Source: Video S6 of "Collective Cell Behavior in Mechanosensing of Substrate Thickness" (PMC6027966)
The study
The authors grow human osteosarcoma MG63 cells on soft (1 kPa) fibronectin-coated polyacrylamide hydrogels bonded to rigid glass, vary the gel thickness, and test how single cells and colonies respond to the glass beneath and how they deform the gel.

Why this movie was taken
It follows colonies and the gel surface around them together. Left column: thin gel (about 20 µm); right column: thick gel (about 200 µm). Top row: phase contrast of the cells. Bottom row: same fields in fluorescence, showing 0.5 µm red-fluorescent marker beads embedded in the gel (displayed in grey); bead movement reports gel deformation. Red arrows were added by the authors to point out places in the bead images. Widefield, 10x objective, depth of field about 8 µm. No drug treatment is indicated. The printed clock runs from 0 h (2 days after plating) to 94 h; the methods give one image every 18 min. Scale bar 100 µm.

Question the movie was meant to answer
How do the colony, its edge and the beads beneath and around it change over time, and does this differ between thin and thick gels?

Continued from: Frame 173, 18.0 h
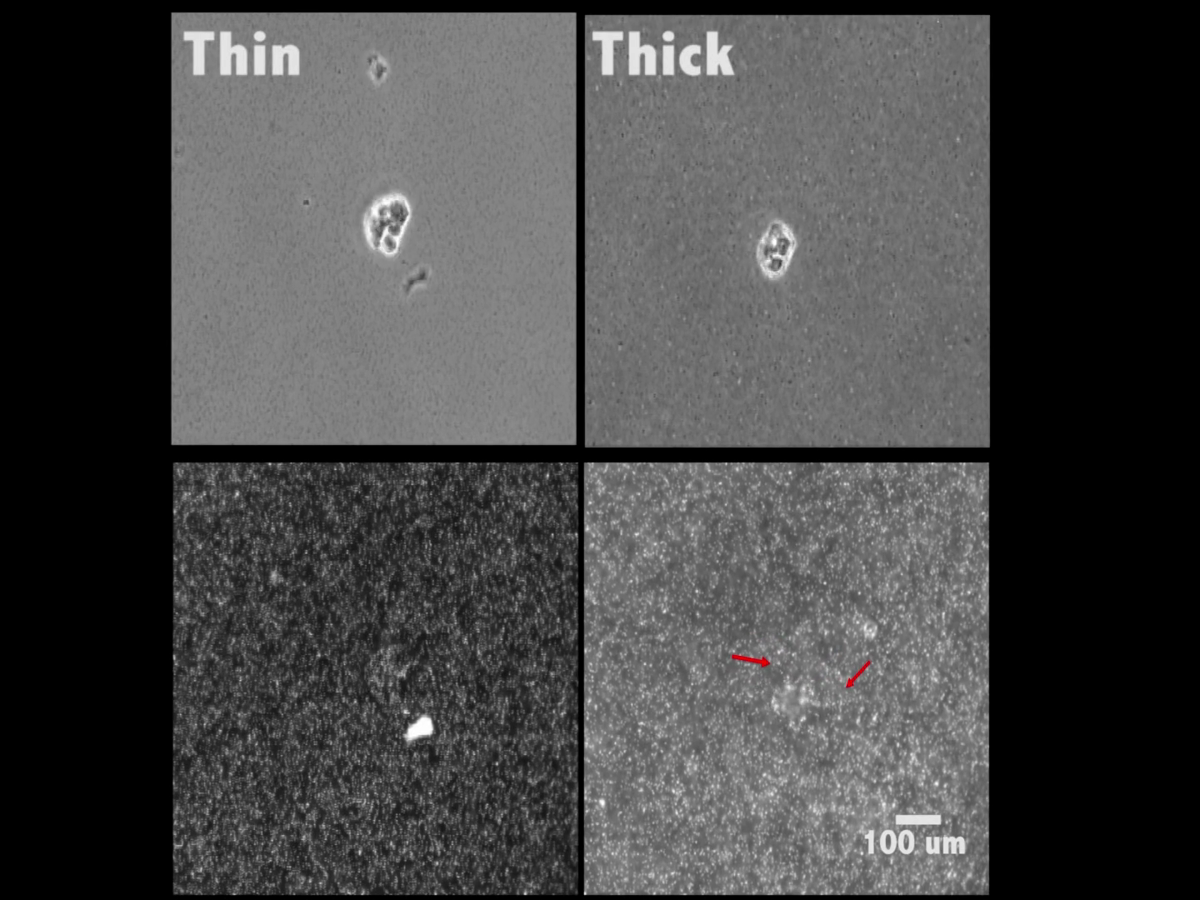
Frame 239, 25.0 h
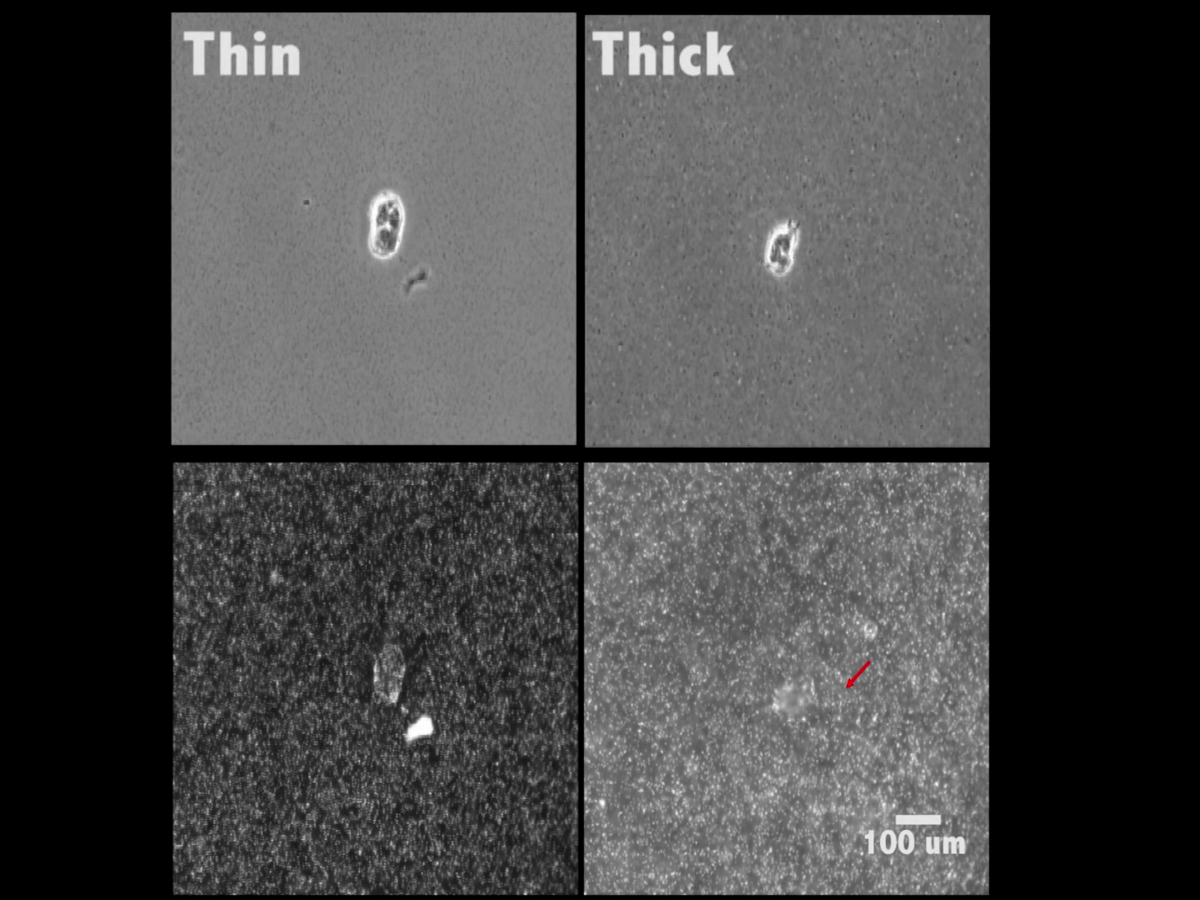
The thin-gel cells restore an even edge and pull on their gel again. By 19.9 h the protruding rounded cell is back within a smooth oval, which then slowly narrows and straightens until 25 h. Over the same hours the nearby beads move back inward, by 1-2 µm at the colony edge, and the faded fluorescent patch returns. Edge smoothing, gel contraction and the patch therefore rise together after falling together, as expected if one actomyosin pull lies behind all three. The bright halo persists, so the group stays tall.

The small body passes the colony without joining it and leaves the field soon after 23.1 h. It slows beside the colony, then covers roughly 100 to 170 µm in about 40 minutes, too fast for ordinary crawling by this cell type. It was therefore probably a loose cell or debris drifting, not a migrating or attracted cell as I suggested.

The thick-gel cells shift into a slimmer, slightly tilted oval with a small bump at one end. In the thick-gel bead field the inward displacement grows to about 5 µm, so the drop to one authors' arrow does not mean that traction has relaxed overall.

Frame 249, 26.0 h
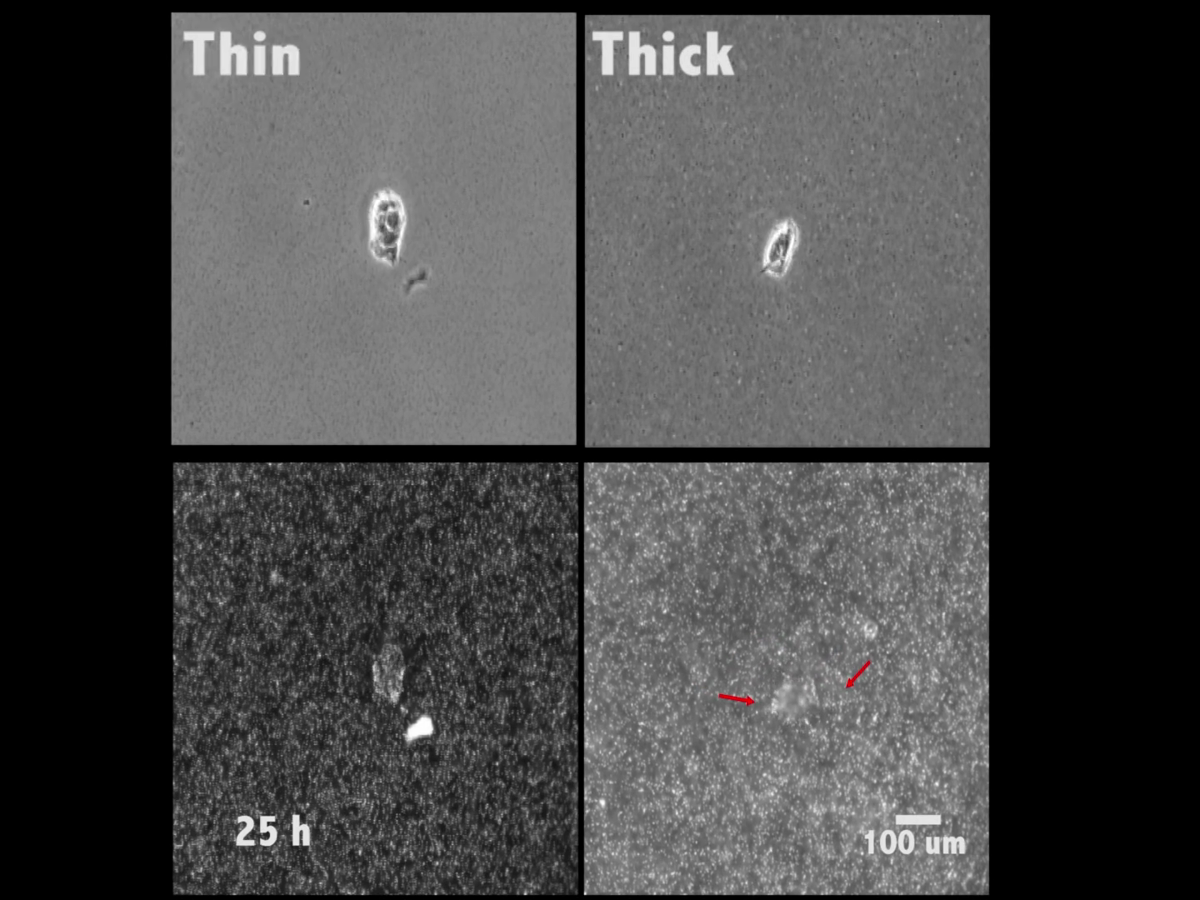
Both colonies now put out a small point at one end, perhaps where a cell is locally overcoming the shared edge tension. On the thin gel, the colony stays a smooth oval until 25.8 h. By 26.0 h its end nearest the debris has lost part of its halo and extends a dark tip, roughly 10-20 µm, toward that debris. The cell there is probably thinner, with actin pushing out a protrusion that may grip fibronectin, but one frame cannot rule out a bleb, and earlier bulges were reabsorbed. The rest stays tall.

The thick-gel cells absorb the bump at one end and draw into a slimmer tilted oval, while a fine dark projection appears at the opposite end by 25.8 h and persists.

The inward displacement of the thin-gel beads is unchanged and the fluorescent patch does not follow the new tip, so any pull there is weak, too brief or too local to see. The authors' second arrow returns at 25.5 h in the thick-gel bead field, but those beads ease back by only about half a micrometre near the patch. The arrow therefore does not mark a general increase in traction, and these beads may not lie under the cells shown.

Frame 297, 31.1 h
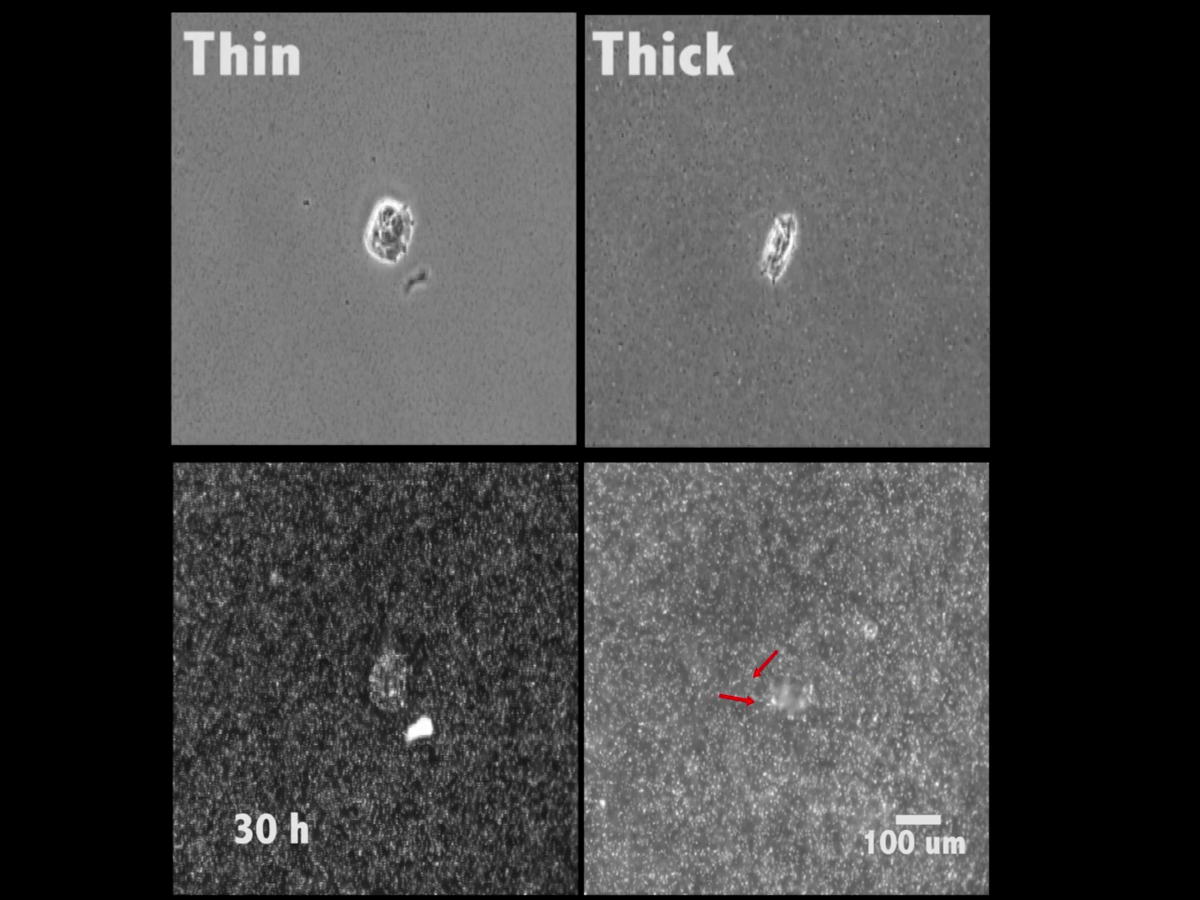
The two colonies are changing shape in opposite ways while staying cohesive. On the thin gel, the dark tip is gone by about 27.7 h, so it was another transient protrusion and not the start of spreading. The cells then pack into a shorter, broader mass, which is nearly round by 31.1 h. Most of its edge keeps a strong halo, but the flank toward the thick-gel side is knobbly with a broken halo, probably where individual cells bulge against the shared edge tension.

The thick-gel cells draw together briefly around 28.5 h, then stretch into a longer, narrow group with rough ends. Cells there may be aligning and pulling along the long axis, though rearrangement alone could produce this.

The thin-gel beads stay drawn in by about 1-2 µm at the colony edge, so its change of shape costs it little grip, and the fluorescent patch broadens with the colony. In the thick-gel bead field the contraction deepens from about 5 to 7 µm within 50-100 µm of the patch. As one authors' arrow disappears by 30.2 h and another appears on the opposite side by 31.1 h, the pull grows all round and does not simply move from one site to the other.

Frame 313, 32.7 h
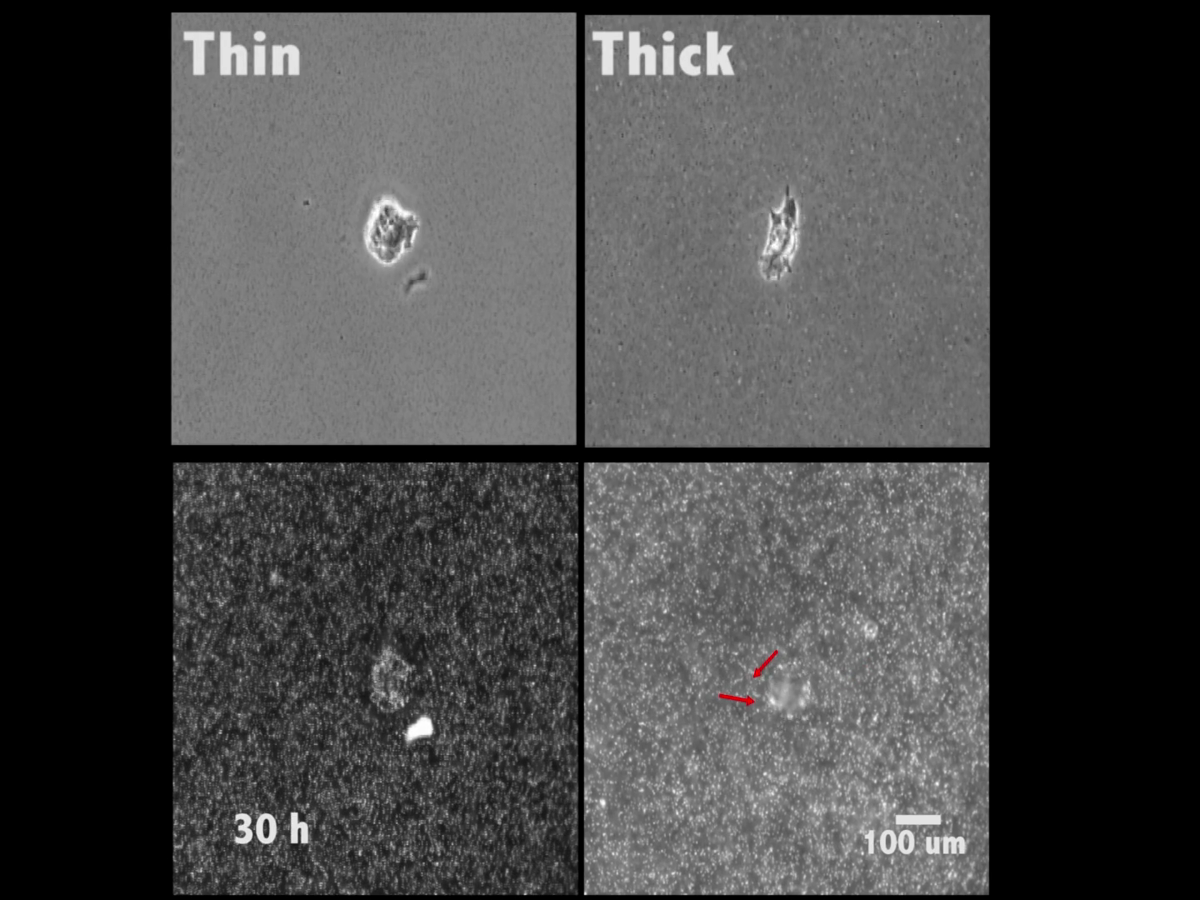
The thick-gel colony is now reaching onto the gel in a more sustained way, and its area grows by about a third. By 31.4 h a cell at one end sends out a thin dark process, which extends roughly 40 µm past the old edge by 31.9 h. A second, shorter spike appears beside it by 32.2 h. By 32.7 h the first process has broadened at its base, and the edge between the two curves inward. Actin probably drives the extensions, and a concave edge is what actomyosin tension produces between points held by integrin adhesions. The cells there therefore probably grip fibronectin and pull, which supports my earlier guess of pulling along the long axis.

On the thin gel, the knobbly flank pushes out into a blunt bulge by 32.7 h, while the rest keeps its halo. Similar bulges were reabsorbed before.

The thick-gel bead patch becomes more ring-like but does not follow the new process, as would happen if these beads belong to another colony. Their inward displacement holds at about 7 µm. The thin-gel beads also stay displaced by about the same amount, so this change of shape barely alters the total pull.

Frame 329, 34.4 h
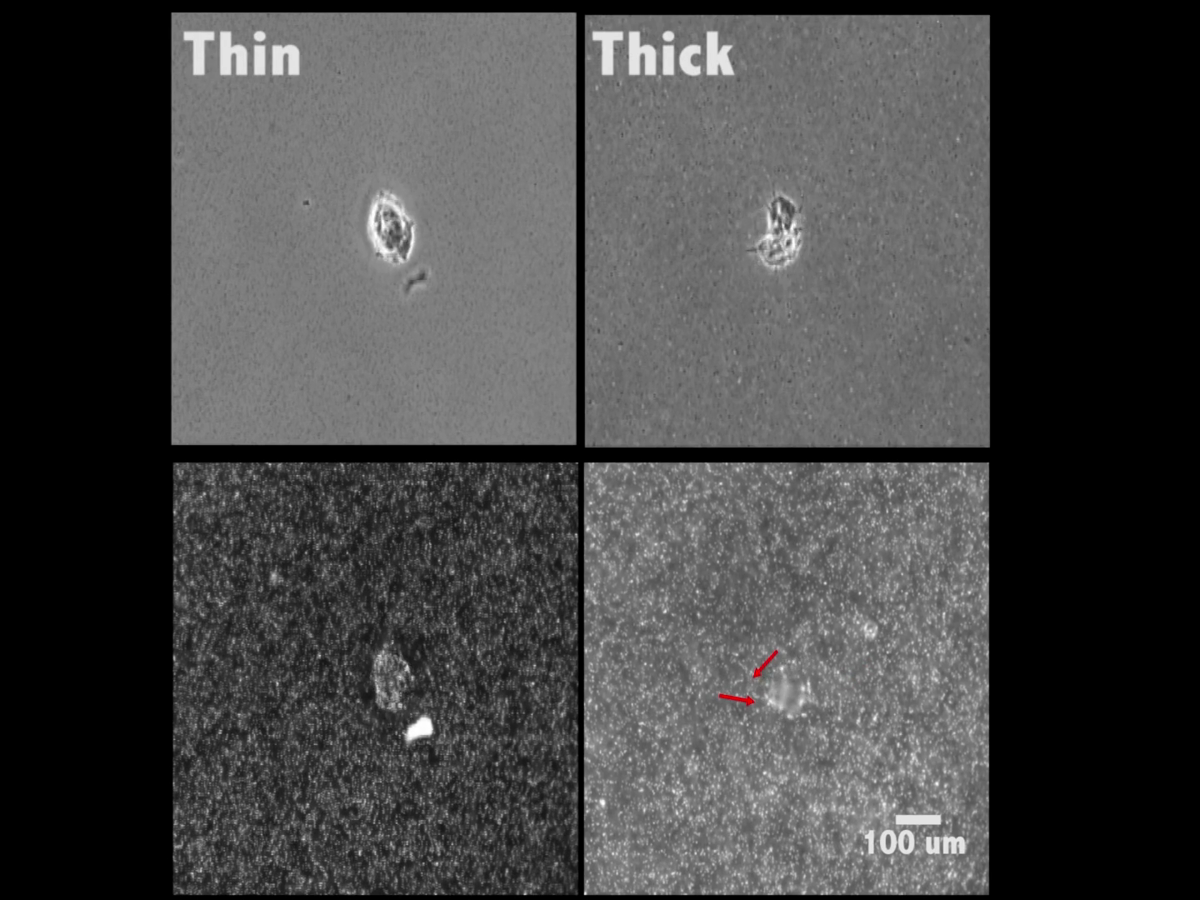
The thick-gel cells withdraw their longest process but keep the ground gained, and one cell behind it flattens. The process lasts through 33.0 h and is essentially gone by 34.4 h, when the cluster is shorter and rounder and a fine new spike stands out on the flank. Its area stays about a third above that at 31 h, however, and the cell at the old base has become broad and dark without a halo. That cell has probably spread on fibronectin and is thinner than its neighbours, so loss of one protrusion, after 2-3 h, did not mean loss of grip there. The other cells still crowd together under cortical tension.

On the thin gel, the blunt bulge is absorbed by 33.6 h, and the colony lengthens into a smooth, haloed oval by 34.4 h, as after earlier bulges. The beads at its edge are drawn in further, to about 3 µm, and its fluorescent patch narrows, so the re-formed oval is probably contracting.

In the thick-gel bead field the inward displacement also increases slightly, to about 8 µm, several times that on the thin gel at the same distance.

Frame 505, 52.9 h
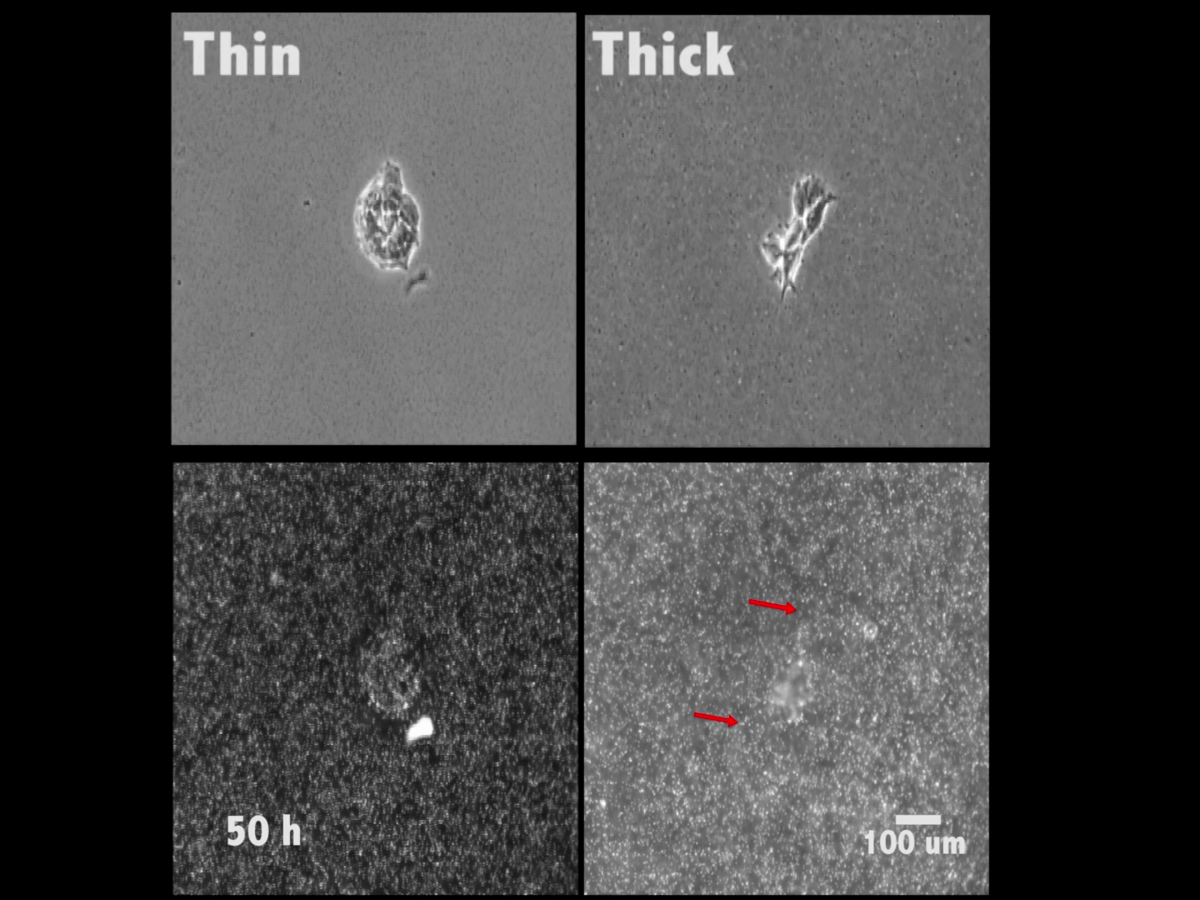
The thick-gel colony spreads first, then stalls, while the thin-gel colony catches up. From about 36 h the thick-gel cells send spikes out in several directions and separate into distinct dark, flattened bodies. By 42-43 h the group covers about 1.7 times its 34 h area and is some 40% larger than the thin-gel colony. It then draws back slightly into an elongated group, roughly 1.6 times its 34 h length. One end reaches out as a narrow arm, then shortens into a fan, while the opposite end extends spikes. Thickness alone therefore did not prevent spreading. Cells at both ends probably grip and pull along the shared axis.

The thin-gel colony doubles its area by 53 h, with most of the gain after 40 h, and overtakes the thick-gel one around 48 h. It stays broader and smoother, with a thinner halo, and late on puts out a stubby projection. Division, spreading or both could explain the growth; I see no division directly.

In the thick-gel bead field the inward displacement eases to 5-6 µm at 42 h, then reaches about 9 µm by 53 h, and a bright streak forms near 48-50 h. It resembles a fold, but I cannot assign it to the arm because these beads may belong to another colony. The thin-gel beads move in by only 1-2 µm at the same distance.

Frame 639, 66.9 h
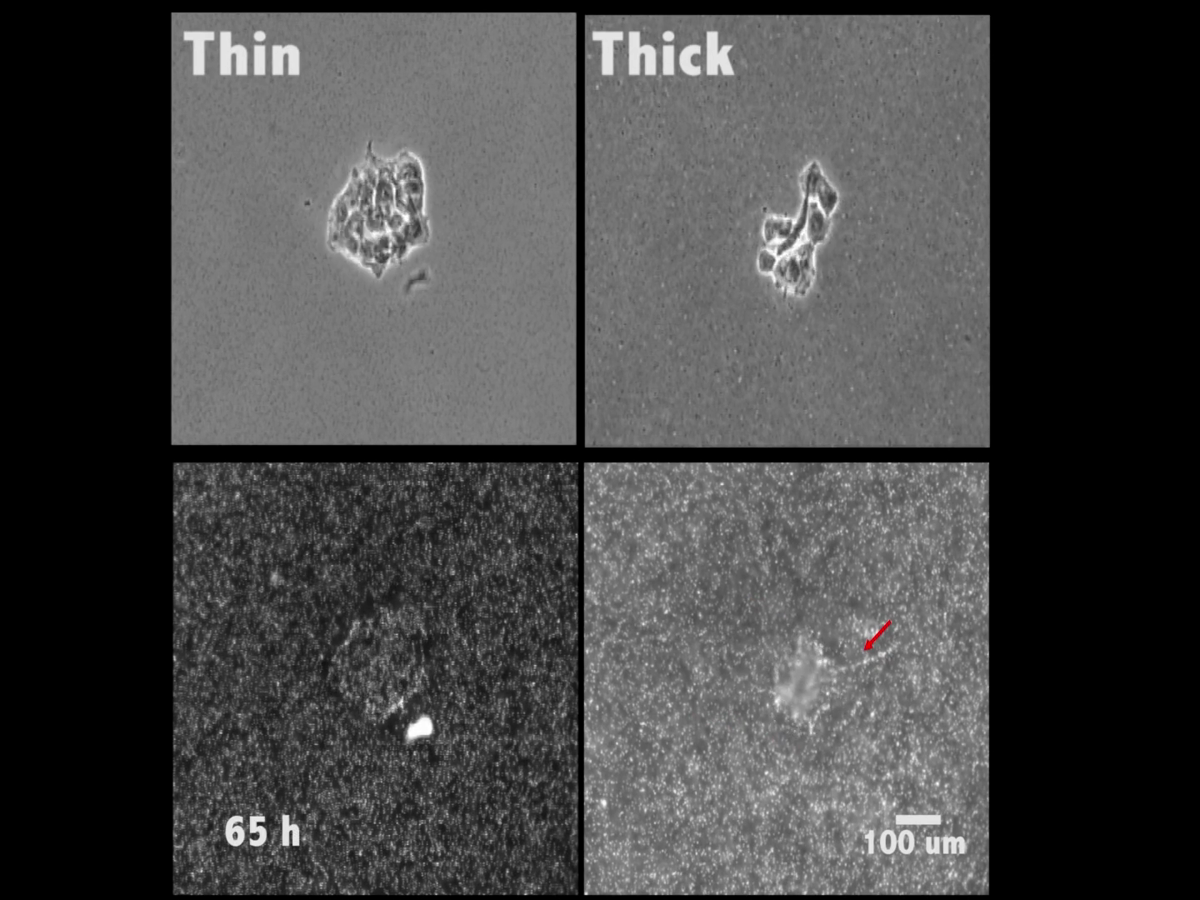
The thin-gel colony keeps spreading and now clearly pulls its gel inward, while the thick-gel bead field is pulled farther and over a wider area. By 65 h on the printed clock, the thin-gel colony covers about 1.6 times its 53 h area as a broad, cohesive sheet with distinct cell bodies. Its scalloped edge carries short points, and one spike lengthens late. Cells probably grip at these points, with contractile edges between them. Growth in cell number may contribute, though I cannot identify a division. The beads 50-100 µm beyond its edge have moved in by about 2 µm, nearly double the earlier value, so the sheet pools more traction as it grows.

The thick-gel cells first bunch into a shorter, lobed group, then draw out again into a narrow, irregular one, gaining almost half in area.

In the thick-gel bead field, beads 100-150 µm beyond the patch are displaced by about 5 µm, four to five times the thin-gel value, as expected when glass lies farther below. A short bead streak appears, then a longer one, over 100 µm, running outward. It is probably a crease made by focused pulling. These beads may belong to another colony, so I do not match the streaks to the cells shown.

